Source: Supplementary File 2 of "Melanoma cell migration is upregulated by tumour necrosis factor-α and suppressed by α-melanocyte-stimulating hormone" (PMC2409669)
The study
The authors scrape a cell-free gap (about 1 mm wide) with a pipette tip through a 90% confluent layer of cultured human melanoma cells (HBL or C8161 lines) and follow the gap over about a day. They test the inflammatory cytokine TNF-α, the peptide α-MSH, and a neutralising antibody to the β1 integrin subunit.

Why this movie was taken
The frames are labelled "C8161 +B1", which most likely means C8161 cells with the anti-β1 integrin neutralising antibody (4 µg/ml in the paper); the file itself has no descriptive caption. Unlabelled cells, transmitted-light view on an inverted microscope at 37°C, greyscale, single panel, no untreated control alongside. The printed clock runs from 14:59:47 on a Tuesday to 14:00:08 the next day, about 23 h. The methods state one frame every 2 min, but the file's distinct frames work out nearer 5 min apart. No scale bar.

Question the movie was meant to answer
With the antibody present, how do the C8161 cells behave at the edges of the scratch, and what happens to the gap over time?

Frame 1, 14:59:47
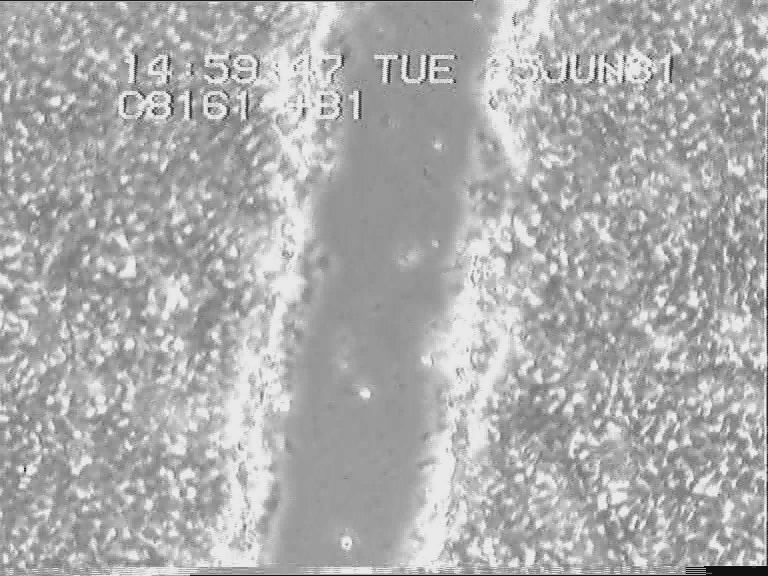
Two sheets of C8161 melanoma cells face each other across a strip of bare substrate left by the pipette tip, and the strip is still open along its whole visible length. Away from the cut the cells are densely packed, as expected near confluence. Both margins are piled into thick, strongly refractile ridges, probably cells that were peeled up, rounded or crushed by the scrape, and the ridges hide the individual edge cells. A few isolated bright bodies in the gap are probably loosened cells or fragments. I cannot make out protrusions reaching into the gap, though at this resolution thin lamellipodia could be missed.

In other scratch assays, loss of neighbours frees edge cells to polarise: actin polymerisation pushes a lamellipodium forward, integrins grip the matrix beneath it, and actomyosin contraction hauls the cell body along while rear adhesions release. Integrins containing the β1 subunit bind matrix proteins such as fibronectin, laminin and collagen. If the label means the neutralising antibody, the experiment asks how much this grip matters. Blocking it could slow spreading and advance, or even loosen cells, unless other integrins such as αv partners compensate. With no control alongside, this movie can show whether the gap closes, but not how much the antibody slows it.

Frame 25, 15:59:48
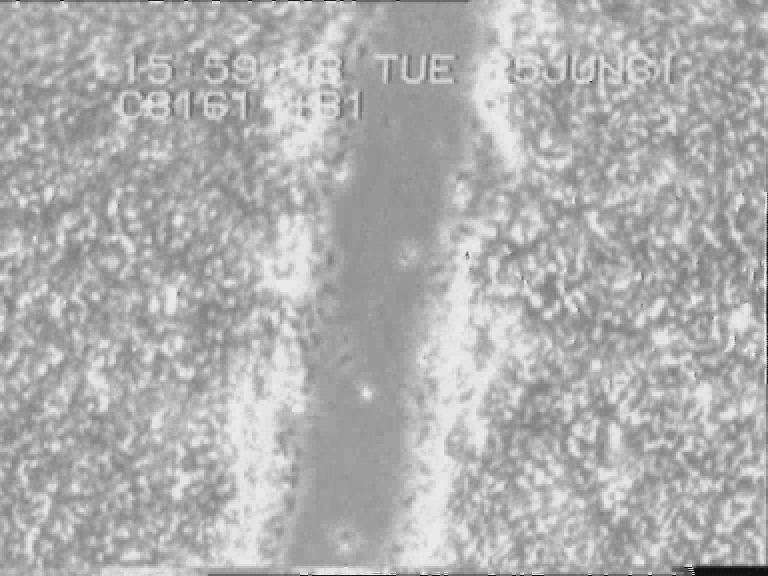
The C8161 sheets have begun to close the wound within the first hour. Both margins move in gradually, leaving the bare strip roughly a quarter to a third narrower at mid-length, while a bright body stuck in the gap stays put, so this is not stage drift. On one side, low-contrast and presumably flattened cells now lie ahead of the bright ridge and have reached a faint patch that was isolated in the gap. At mid-length that ridge creeps after them, only about a third to half as far, and toward one end it hardly moves. On the opposite side the refractile material itself bulges inward. Cells well behind either margin stay in place, so the advance draws on the margin rather than on the whole sheet.

This early advance is probably edge cells respreading and extending lamellipodia after the scrape, helped by relaxation of the piled-up margin; one hour is too short for division to contribute much. Softer focus may exaggerate the narrowing slightly. If the β1 antibody is present, it has not abolished spreading: the block may be incomplete, or other integrins such as αv partners may supply grip. I see no mass detachment.

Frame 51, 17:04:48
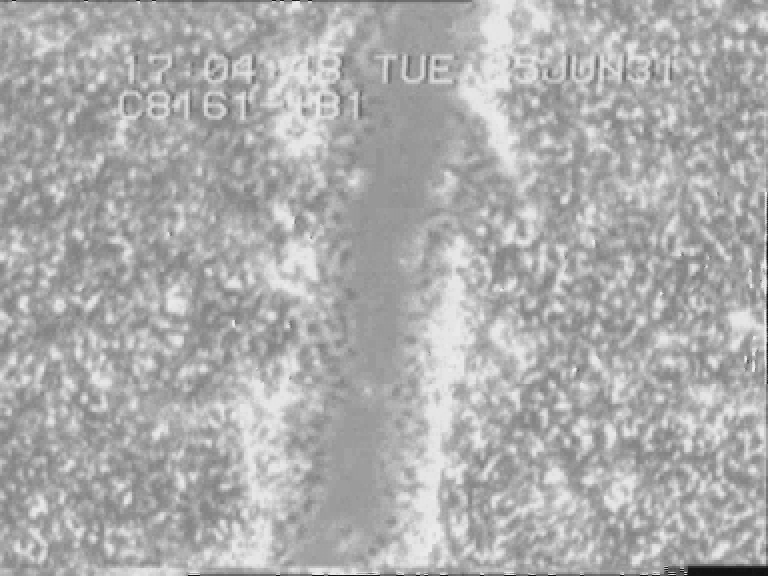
Both C8161 margins keep advancing, and the side that earlier only bulged now sends out flattened cells too. There, a low-contrast, finely streaked fringe, its streaks pointing into the gap, extends ahead of the refractile ridge, while the ridge thins to a narrow band. Piled-up cells are probably respreading and crawling out of it, though single lamellipodia are not resolved. The opposite margin also widens its flat apron as its ridge breaks up.

Advance is gradual, with no obvious pause, leaving the strip about 40–45% narrower at mid-length than an hour ago. It lags at one end, where a thick ridge remains. The stationary body at mid-gap now has cells closing in from both sides, and another has been reached by the margin.

The rate has not visibly fallen, so respreading alone looks less sufficient and active migration more likely. If β1 is blocked, the remaining traction is enough for both edges to move, perhaps through αv integrins or residual β1. Without a control, partial slowing cannot be judged.

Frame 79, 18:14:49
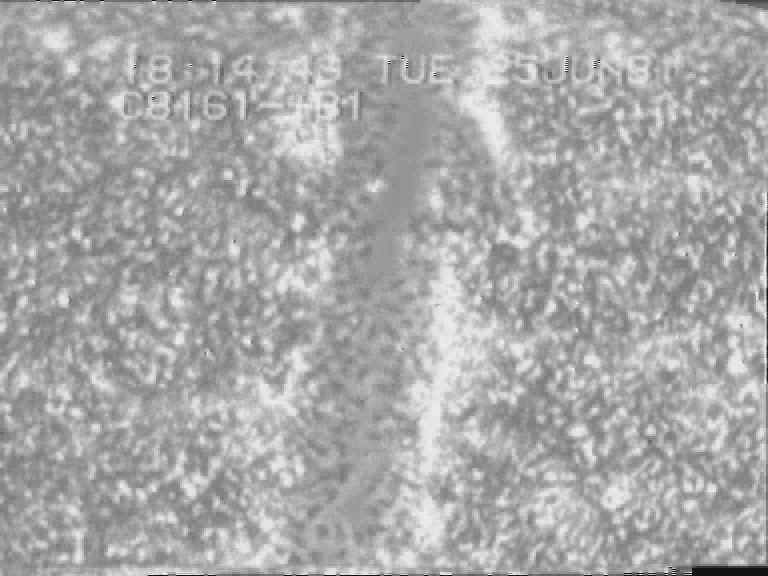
The two C8161 fronts have now met along much of the middle of the wound, so closure is changing from advance over bare substrate to cell-cell contact. Flattened, low-contrast cells from both sides close in steadily and interdigitate in the last part of the interval, also covering the area around the stationary mid-gap body. A narrow bare slit remains toward the end where the thick ridge persists, with a shorter oblique one at the other end. The bridge is looser and flatter than the sheets behind it, which fits crawling cells filling the gap better than the whole sheet sliding in.

One ridge has largely dispersed and the other is patchier, probably as piled-up cells spread or feed the apron. Migration probably dominates; some division cannot be excluded.

If β1 is blocked, residual β1 or αv integrins evidently support closure within about three hours, arguing against a strong block of migration here. Partial slowing remains untestable. Whether the fronts now stop on contact or overlap is not resolved.

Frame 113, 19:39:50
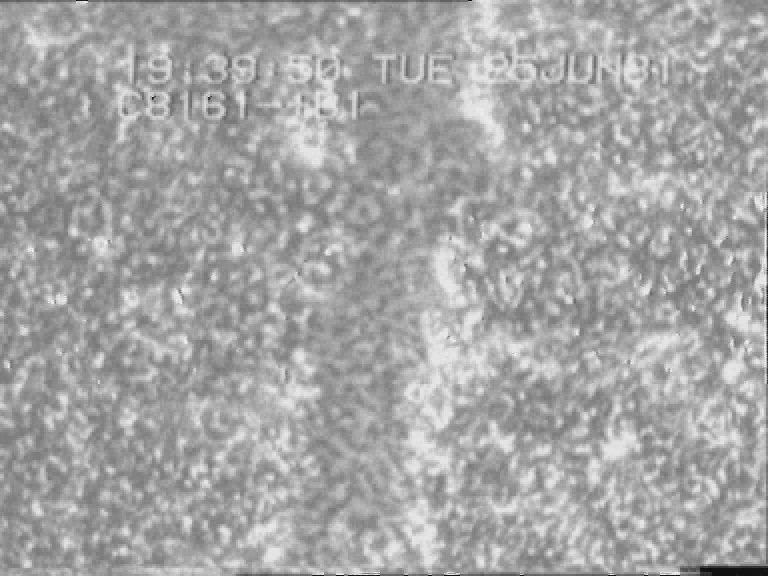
The C8161 cells have finished closing the wound, and the tissue now passes from closing the gap to filling it in. The oblique slit is covered first, within about a quarter of an hour. The longer slit beside the persistent ridge narrows from both sides; by about 19:00 only a small bare patch remains next to the ridge, and it is covered between about 19:15 and 19:25, a little over four hours into the recording. In the short time left no bare strip reopens.

Contact does not stop the cells at once. Those on both flanks keep moving toward the seam, at about half the pace they had while the gap was open. The seam stays a flatter, lower-contrast band than the old sheets, though its texture coarsens. Cells there are probably still well spread and thinner, with more moving in. The large ridge shrinks into separate clumps, consistent with piled-up cells respreading, though slightly changed focus may soften it. The mid-gap body fades into the seam; whether it was overgrown, spread or detached is unclear.

If β1 is blocked, remaining adhesion suffices for full closure, but delay relative to untreated cells remains unknown. Contact inhibition versus overlap is still unresolved.

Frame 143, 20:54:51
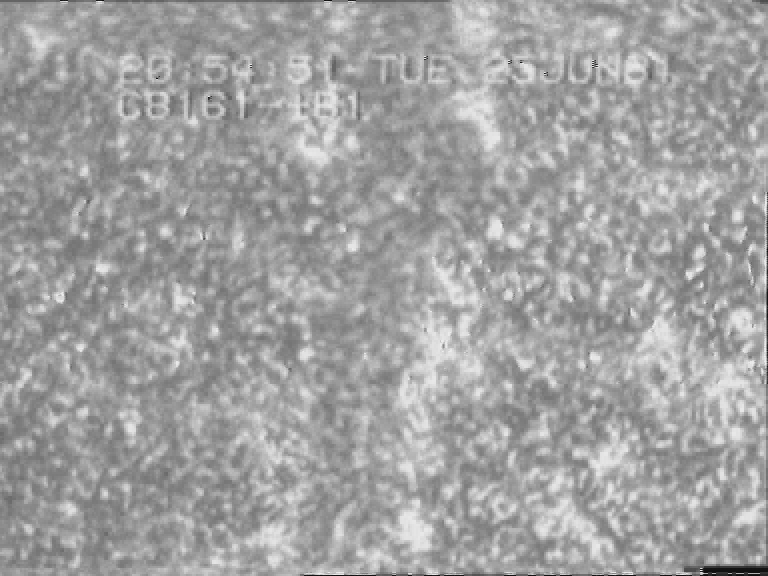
The C8161 layer is now erasing the difference between the healed seam and the older sheets, with no bare substrate reappearing. Cells on both flanks still drift steadily toward the seam, at roughly a third of the pace they had while the gap was open, so the inward flow outlasts the gap by more than an hour. The flat band fades gradually, first toward the end where the gap closed last and then along mid-length, until its border with one sheet is hard to find. The seam gains granular texture, while the neighbouring sheet becomes finer and lower in contrast. Both fit crowded marginal cells spreading into the thinner seam, although softer focus could account for part of the texture change.

The opposite ridge thins and breaks up more slowly, and a few compact clumps hardly move, so some piled-up cells remain poorly spread. Behind it, a small round bright body appears around 20:17 and is fading by 20:54. This could be mitotic rounding, but no daughter cells are resolved.

If β1 is blocked, cells still hold on and move nearly six hours in. Closing the gap has slowed the layer but not frozen it, and overlap at the seam remains unresolved.

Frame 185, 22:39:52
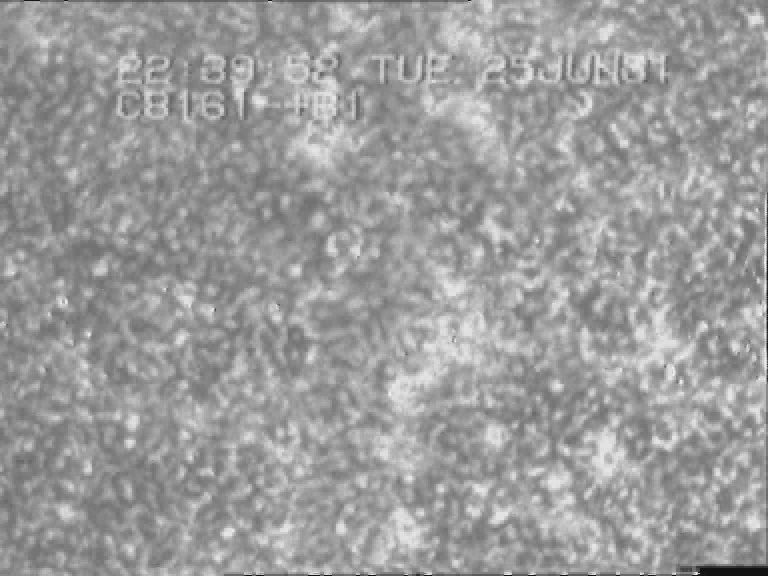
The C8161 layer is now remodelling as one continuous sheet, while the last of the wound-directed movement dies down. Cells on both flanks still creep toward the seam, but at only about a fifth of the closing pace. Along mid-length the flat seam gradually takes on the granular texture of its surroundings, and no bare substrate reopens. The last long ridge loses its line along the old margin: its lower part disperses by about 22:05, while the rest broadens into a diffuse, oblique patch. Cells there are probably spreading and being drawn into the seam, though overlapping layers would look similar.

In the older sheet behind that ridge, a broad refractile area disperses by about 21:50, while a neighbouring patch tightens into a compact, ragged clump and another clump persists. Crowding therefore relaxes in some places and is kept or concentrated in others. If β1 is blocked, weakened matrix grip might favour such clumping, but dense cultures also do this unaided. Division may now add cells, but none is resolved.

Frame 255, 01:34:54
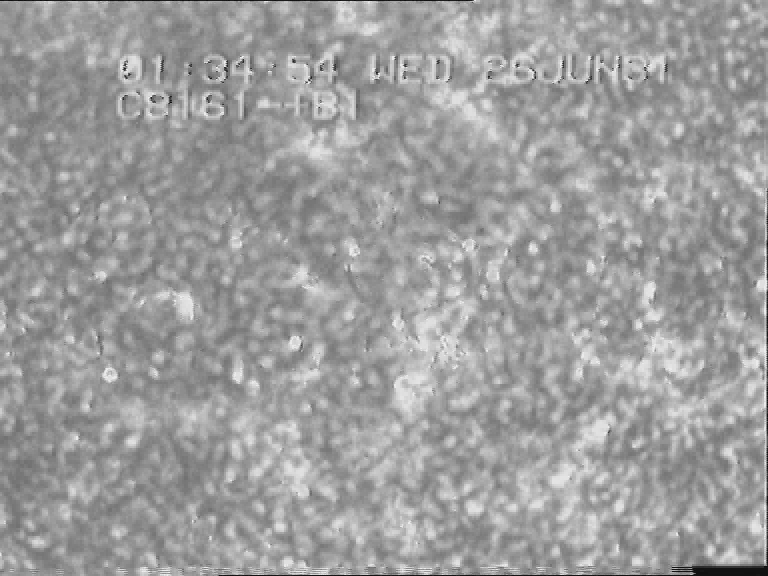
The C8161 layer stays closed and settles, with inward movement now nearly one-sided. Cells on the side of the last ridge still creep toward the seam at about a fifth of the closing pace, while the opposite flank has almost stopped. That fits a remaining crowded margin slowly relaxing after the other has levelled out. Much of the fine pattern of the layer now survives for an hour in place, in the seam as well as in the old sheets, so most cells shift by small distances rather than travelling.

Crowding changes slowly and unevenly. The ragged clump behind the last ridge loosens within half an hour, by about 23:10, which weakens my earlier suggestion that poor matrix grip might favour lasting clumps. The oblique remnant of the ridge shrinks more slowly: its tail blends into the surrounding sheet by about 00:40, leaving a small broken patch. Another refractile patch in that older sheet tightens around 00:40, then loosens again without disappearing.

In the last half hour, small round bright bodies stand out across seam and older sheets alike, mainly because their surroundings soften; they do not clearly become more numerous. They may be cells rounding for mitosis, or dying or loosened cells lying on top, and no daughters are resolved. If β1 is blocked, over ten hours have brought no sheet-wide detachment.

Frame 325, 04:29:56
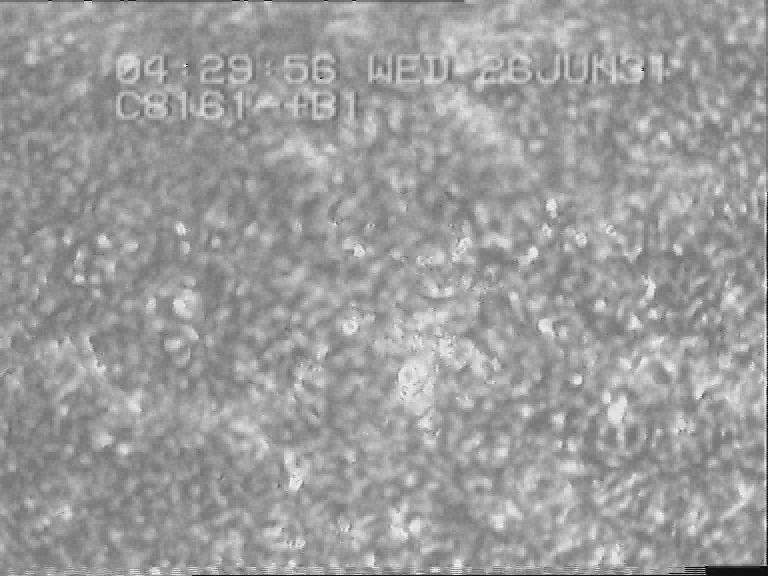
The C8161 layer remains closed, and the drift toward the old wound has now ended. Cells shift only locally, by small amounts and in no shared direction, with seam and older sheets alike. Much of the layer's fine pattern stays recognisable in place for an hour or more, so these cells jostle and change shape more than they travel.

In one older sheet, a broad refractile area loosens by about 02:30. A neighbouring patch draws into a narrow streak at about that time, then disperses over the next hour or so. Such changes in crowding probably reflect cells spreading and shifting against neighbours; whether they change places is not resolved.

The central refractile patch, probably the last ridge remnant, behaves differently. It stretches into an irregular oblique band by about 03:00, then contracts into a compact clump with rounded outlines, so some cells there probably stay piled up or poorly spread. My earlier picture of this remnant steadily shrinking was too simple.

Small bright bodies remain scattered across the layer, but their population turns over: one ring-shaped body is gone within half an hour, while others appear later. Mitotic rounding fits that timing, as do loose or dying cells; no daughters are resolved. If β1 is blocked, attachment still holds beyond thirteen hours.

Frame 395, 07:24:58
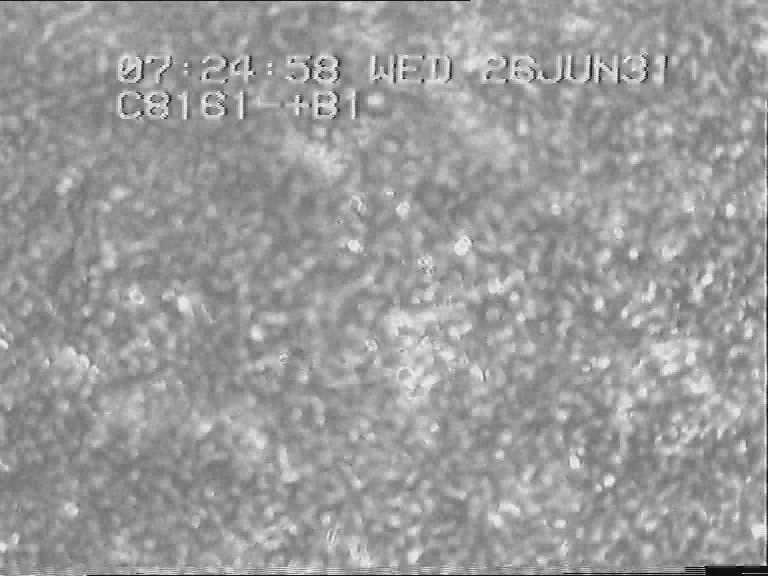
The C8161 layer stays closed and keeps rearranging locally, and even its more stubborn piled-up cells now partly loosen. The compact central clump holds until about 05:30, then opens into a broader, more broken patch, although a ring-like outline remains there. A large bright body in one older sheet follows a similar course: compact until about 05:30, irregular by 05:57, and blended into its surroundings by 07:24. These cells are probably spreading or being drawn into the layer, though detachment or a small focus change could also remove their bright outlines. Nearby refractile cells shift and regroup, so crowding is not simply disappearing.

Small bright bodies still come and go, but one seen by 05:57 remains for nearly an hour and a half. That is rather long for ordinary mitotic rounding, so a loose, dying or arrested cell is at least as likely. I resolve no daughters.

If β1 is blocked, more than sixteen hours have still produced neither a reopened gap nor sheet-wide detachment.

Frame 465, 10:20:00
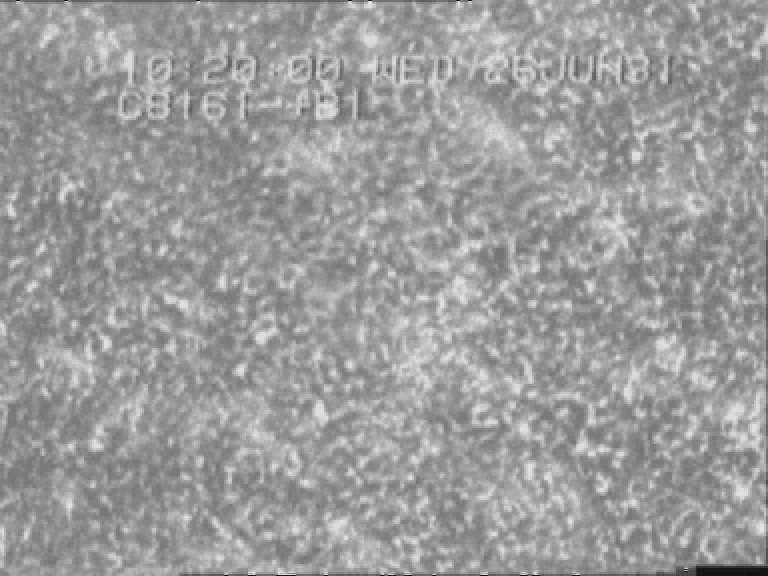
The C8161 layer is still closed at over nineteen hours, and its remaining crowded cells keep loosening unevenly. At about 07:47 the whole layer takes on a fine, net-like texture and loses nearly all its small round bright bodies within a single step of the recording. A change this sudden and uniform is a focus or recording shift rather than every cell changing shape, so I would not read it as mass spreading, division or clearance of dead cells. It also weakens my earlier use of appearing and disappearing bodies as evidence of cell turnover.

After that shift, slower changes are more trustworthy. The central patch, probably the ridge remnant, is still compact at 07:54, broadens by about 08:50 and then largely merges into its surroundings. Of two soft refractile streaks, one fades while the other persists. The lasting one has the position and slant of a piece of the original scraped margin, so it may be material stuck since the scratch, or a mark in the dish. A clump in an older sheet tightens and loosens but stays. Cells are probably still spreading and shifting locally, over short distances. If β1 is blocked, the remaining adhesions still hold the layer together.

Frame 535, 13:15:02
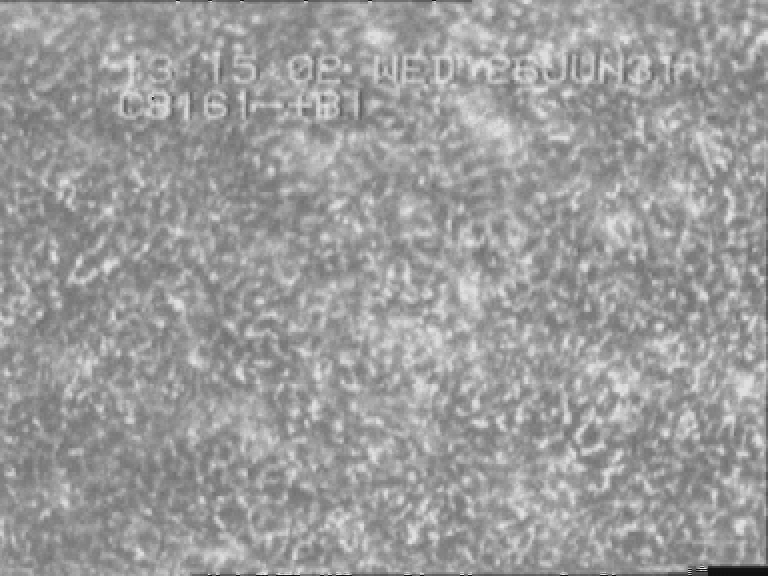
The C8161 layer stays closed more than twenty-two hours after the scratch, and change is now local: small groups of cells regroup, with no shared direction of movement and no bare strip. In one region, a ring-like cluster is visible at 10:50 and has broken up by 11:17, while compact refractile patches beside it loosen more slowly. From about 11:47 a curved outline appears nearby and keeps roughly its place until 13:15. Elsewhere, a narrow elongated outline becomes clear late in the interval. These could be elongated cells or borders between small groups, but single cells are not resolved.

The more persistent of the two refractile streaks remains in place and softens only slightly while fine texture changes across it. It is probably a fixed remnant of the scraped margin or a mark in the dish, so it says little about whether living cells stay crowded. The former ridge area stays diffuse, without re-forming a compact clump.

Cells are probably still making and releasing adhesions while packed among neighbours. If β1 is blocked, remaining integrins and cell-cell contacts still hold the layer, although antibody activity this late is unknown.

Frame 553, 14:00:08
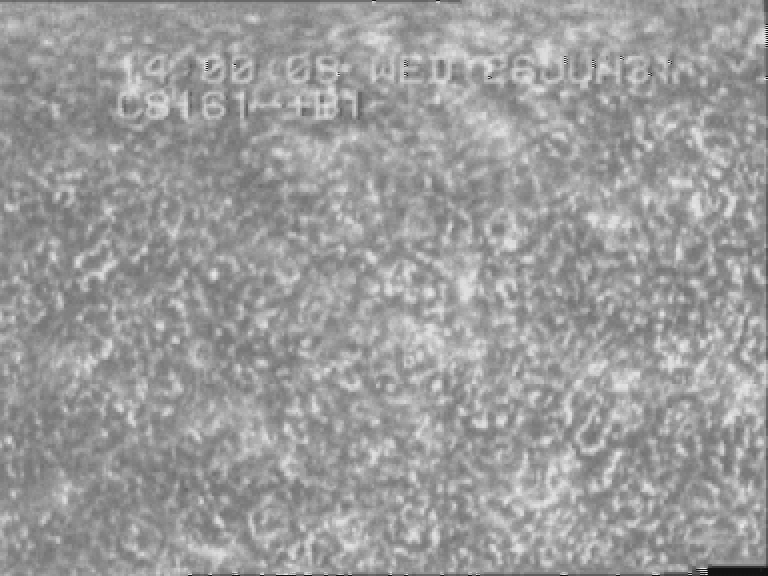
The C8161 layer ends the recording still closed, about 23 hours after its start, with only small neighbourhoods rearranging. The curved outline keeps its rounded end in place, while its sides lengthen gradually into a narrow loop, clearest from about 13:45. This could be a cell elongating between its neighbours or the border of a small group, and its slow change fits cells shifting against one another. Refractile material beside it gathers into a broader patch late on. In one older sheet, a slender outline becomes shorter and more irregular, whereas the narrow one noted earlier is no longer distinct. The fixed refractile streak softens further but stays.

Overall, the cells covered the gap in a little over four hours, kept drifting toward the seam at a falling pace for several more, and then held a closed, slow layer to the end. If β1 was blocked, residual β1 or other integrins supported both migration and lasting attachment. Without a matched control, the movie cannot show whether the antibody slowed closure, nor separate the contributions of migration and division.

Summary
C8161 cells close a wound by spreading and crawling into open space, keep drifting inward after contact, then settle into a slow continuous layer. At 14:59 two dense sheets flanked a bare strip, their margins piled into refractile ridges. By 16:00 the strip had narrowed by a quarter to a third, and by 17:05 flattened cells extended ahead of both ridges. Movement stayed in a band near each margin; cells farther back hardly shifted. The fronts met along much of mid-length by 18:15, and the last bare patch was covered between about 19:15 and 19:25. Both flanks went on moving toward the seam, at about half the closing pace at first, a third by 20:55 and a fifth by 22:40. The ridge side continued until about 01:30. From then until 14:00 the layer stayed closed, with small local shifts in no shared direction.

In other cells, such advance depends on actin-driven protrusion, integrin grip and actomyosin contraction; none of these was visible here. Early closure was probably mostly migration and respreading, since four hours allows few divisions. A one-step texture shift at about 07:47 was probably focus or recording, so fine late changes deserve caution.

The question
If the label means β1-blocking antibody, edge cells still flattened, advanced from both sides and covered the gap in a little over four hours, with no reopening or sheet-wide detachment over nearly nineteen more. The movie answers clearly what happened to the gap, and partly how edge cells behaved; single lamellipodia were not resolved. It does not answer whether the antibody slowed closure. Later frames show the label more fully as "C8161 -+B1". The paper's other movie, labelled "C8161+-B1", contains two recordings whose wider gaps took about ten hours and more than eighteen hours to close. It is not a safe control: the label is ambiguous, the cells are less piled up, and no scale is given. It gives no sign that closure here was unusually slow. Residual β1 or other integrins could explain the movement; a C8161 subline carries αvβ3 and αvβ5 [PMC2683837].

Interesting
First, the starting gap looks only some ten to fifteen cell-sized bright granules wide, perhaps a few hundred micrometres rather than 1 mm. Cells may have advanced at ordinary crawling speed, and quick closure may partly reflect a narrow gap and densely piled margins. Confidence is low to moderate without a scale bar; calibrated imaging of fronts and nuclei would settle it.

Second, closure was uneven: the last bare patch lay beside a thick ridge, one piece of which may still mark its original place as a faint streak at the end. Piled-up cells may be slow to spread, or material there may be stuck fast, but the gap was also slightly wider there. The lag is clear, its cause uncertain. Compare scraped margins with clean barrier-removal margins, with blocking or isotype antibody.

Third, inward drift outlasted contact by several hours and then faded, leaving a layer whose fine pattern persisted longer than in the other movie's recordings. Crowded margins may relax until density evens out, after which packing limits movement; epithelial layers likewise slow, and stop exchanging neighbours, as they become dense [PMC7404176]. Confidence is high for the fading drift, low for its cause, since adhesion block or layering could also slow cells. Sparse nuclear labelling and confocal tracking, with a division marker and matched density, would separate these.

